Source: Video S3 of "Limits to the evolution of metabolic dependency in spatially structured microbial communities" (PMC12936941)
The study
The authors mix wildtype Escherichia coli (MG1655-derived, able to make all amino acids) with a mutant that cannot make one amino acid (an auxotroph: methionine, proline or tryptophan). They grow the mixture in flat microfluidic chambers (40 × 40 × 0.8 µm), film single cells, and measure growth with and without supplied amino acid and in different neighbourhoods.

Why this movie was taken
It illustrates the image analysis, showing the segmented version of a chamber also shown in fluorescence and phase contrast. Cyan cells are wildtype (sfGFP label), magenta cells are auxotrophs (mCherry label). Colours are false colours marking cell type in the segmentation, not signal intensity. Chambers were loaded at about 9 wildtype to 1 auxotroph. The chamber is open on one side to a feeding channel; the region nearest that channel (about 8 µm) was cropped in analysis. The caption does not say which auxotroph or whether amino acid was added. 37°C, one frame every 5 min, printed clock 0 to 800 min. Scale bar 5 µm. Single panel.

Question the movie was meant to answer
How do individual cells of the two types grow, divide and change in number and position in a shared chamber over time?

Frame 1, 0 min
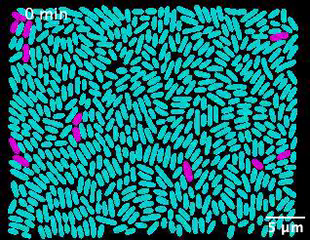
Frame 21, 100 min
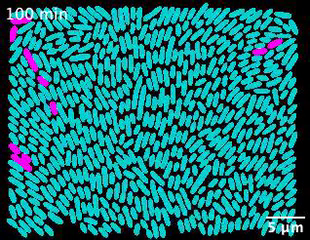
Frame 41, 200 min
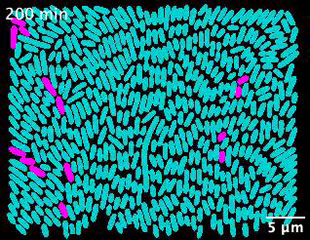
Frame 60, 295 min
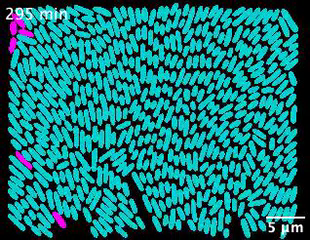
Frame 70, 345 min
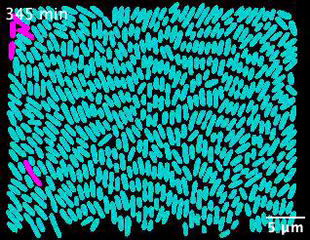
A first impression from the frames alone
The auxotroph corner may be partly a self-made refuge: slow growers at the dead end may weaken the flow that would remove them. The corner group persists for 800 min, and cells on its wall side move only a few micrometres while the central sheet is replaced many times. In the opposite corner, the auxotroph lineage a few micrometres from the walls is carried out by 280 min, and the wildtype sheet there expands with a doubling time of about 70–85 min. Geometry alone should shelter both corners similarly. Displacement in a dead end is set by the growth of the cells behind, so a patch of slow growers should generate less outward push and prolong its own residence. This feedback is my inference. The two groups also started at different distances from the corner.

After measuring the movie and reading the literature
Both corners shelter cells; mutant corner clears slower
In one filmed chamber a back corner shelters wildtype as well as slow-growing mutant bacteria for many hours, but the mutant-holding corner pushed cells out about 20–30% more slowly and its innermost 2 µm cleared later; whether slow growth is the cause was not tested.

The finding proposes that slow-growing auxotrophs in a back corner protect themselves: growing little, they push little, and so delay their own removal. The tests that would settle this, many chambers or amino acid added mid-run, cannot be run here. All three movies show one chamber, so everything below is one auxotroph corner against one wildtype corner.

The raw observation is right: auxotrophs hold the left corner for 800 min while the right-hand lineage leaves. That particular contrast is explained by starting position. The right auxotroph began 2.4 and 4.0 µm from its walls; a left one began 2.6 and 3.0 µm from its walls. Both lineages were last clearly seen at 275 min. The survivors started closer in. Wildtype persists in the other corner too: one lineage can be followed there by eye from the first frame to the last, less surely late on.

The corners are nevertheless unequal. I measured flow from the fluorescence movie, masking the printed clock, which would otherwise fake stagnation in the auxotroph corner. A 5 µm box there expands at 0.355 per hour, against 0.461 at right. Tracers started within 4 µm at time zero remain at 800 min in 125–128 of 361 cases at left but 11–26 of 361 at right; left is also higher from 200 and 400 min. This went against my first reading that both corners hold their founders equally. The wildtype corner still holds tracers starting 1–2 µm out for a median of 590–660 min, so position remains the larger effect.

Timing fits the proposed feedback. In the first 200 min outflow was similar and the left wall strip moved faster than the right; later it nearly stopped as auxotroph area rose. The deficit is near what missing growth predicts. But correlations are weak, wall shape, rod orientation or slowed wildtype neighbours could contribute, and in a simple growth-flow model a slow patch delays nearby points by only 6–8% and is itself squeezed out.

The source paper states that only sidewall cells persist, and its Figure 1 shows feeding slits at the back. Its Figure S2 shows auxotroph counts falling to a low remainder, without positions. Founders held at a closed end and mechanical sheltering of slow clones are known.

Verdict: seen, a corner shelter available to both types, with slower clearance in the auxotroph corner of this chamber. Untested, whether slow growth causes it.

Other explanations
1. Self-made refuge: slow growth weakens outflow and prolongs residence. FOR: deficit of 24% in the 4 µm box, near the 22% expected by mass balance from auxotroph area and published rates 0.20 vs 0.68/h; left equals or exceeds right before auxotroph area rises and falls behind afterwards; higher innermost retention. AGAINST: matched pair exits together; time correlations of auxotroph area with the left-right difference are rho −0.23 to −0.62, only one of four box sizes at p<0.05, uncorrected; in a uniform-friction growth-flow model a slow patch delays nearby points by only 6–8% and is itself squeezed out (box fraction 0.28 to about 0) while an equal-growth patch stays at 0.38 (no wall drag or rods, late loss may be partly numerical). About 30% that it adds measurably to residence here.

2. Corner-specific wall shape or cell packing. FOR: wall features differ, cells re-orient at both corners, and one corner each cannot separate this from growth. AGAINST: left was not slower in the first 200 min. About 40% as a contributor.

3. Slowed wildtype beside auxotrophs. The paper plots this (Fig S5b). Not separated; about 30% as a contributor.

4. Clock or wall-edge tracking artefact as cause of the deficit: tested, rejected, about 5%.

5. Auxotrophs aligned single-file along the wall are mechanically slow because of orientation rather than growth: seen as an arrangement, untested as a cause.

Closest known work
Nearest opened: PMC10718426 (passages). It notes that in a channel open at one end, founders at the closed end remain indefinitely, and that spatial exclusion attenuates fitness differences. Same: position decides who stays. Differs: 1D model, no corner, no cross-feeding.

PMC9789051 (opened, passages): mechanical coupling in dense yeast colonies reduces selection against slower clones. Same broad idea; differs in being an expanding front.

PMC12936941 (source; opened): states sidewall persistence and slow auxotroph growth.

PMC13674858 and PMC10089160: abstracts only, not opened.

Left as new: an auxotroph-holding corner with lower outflow and higher innermost retention than the wildtype corner, in one chamber. Remembered-title searches failed, so absence from print is not established.

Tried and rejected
Backtracked tracers as proof of equal founder retention: withdrawn. Right 5 µm origins lie within 1.6–2.8 µm of the corner, but backward paths contract and the median side distance (0.26 µm) sits at the clamp, so this is weak; forward tracers disagree with equality. Watershed segmentation: merged neighbours, dropped. Unmasked clock text: biased, masked. Disc simulation: no output, unused. Correlation of auxotroph area with outflow: inconsistent. Other movies: same chamber.

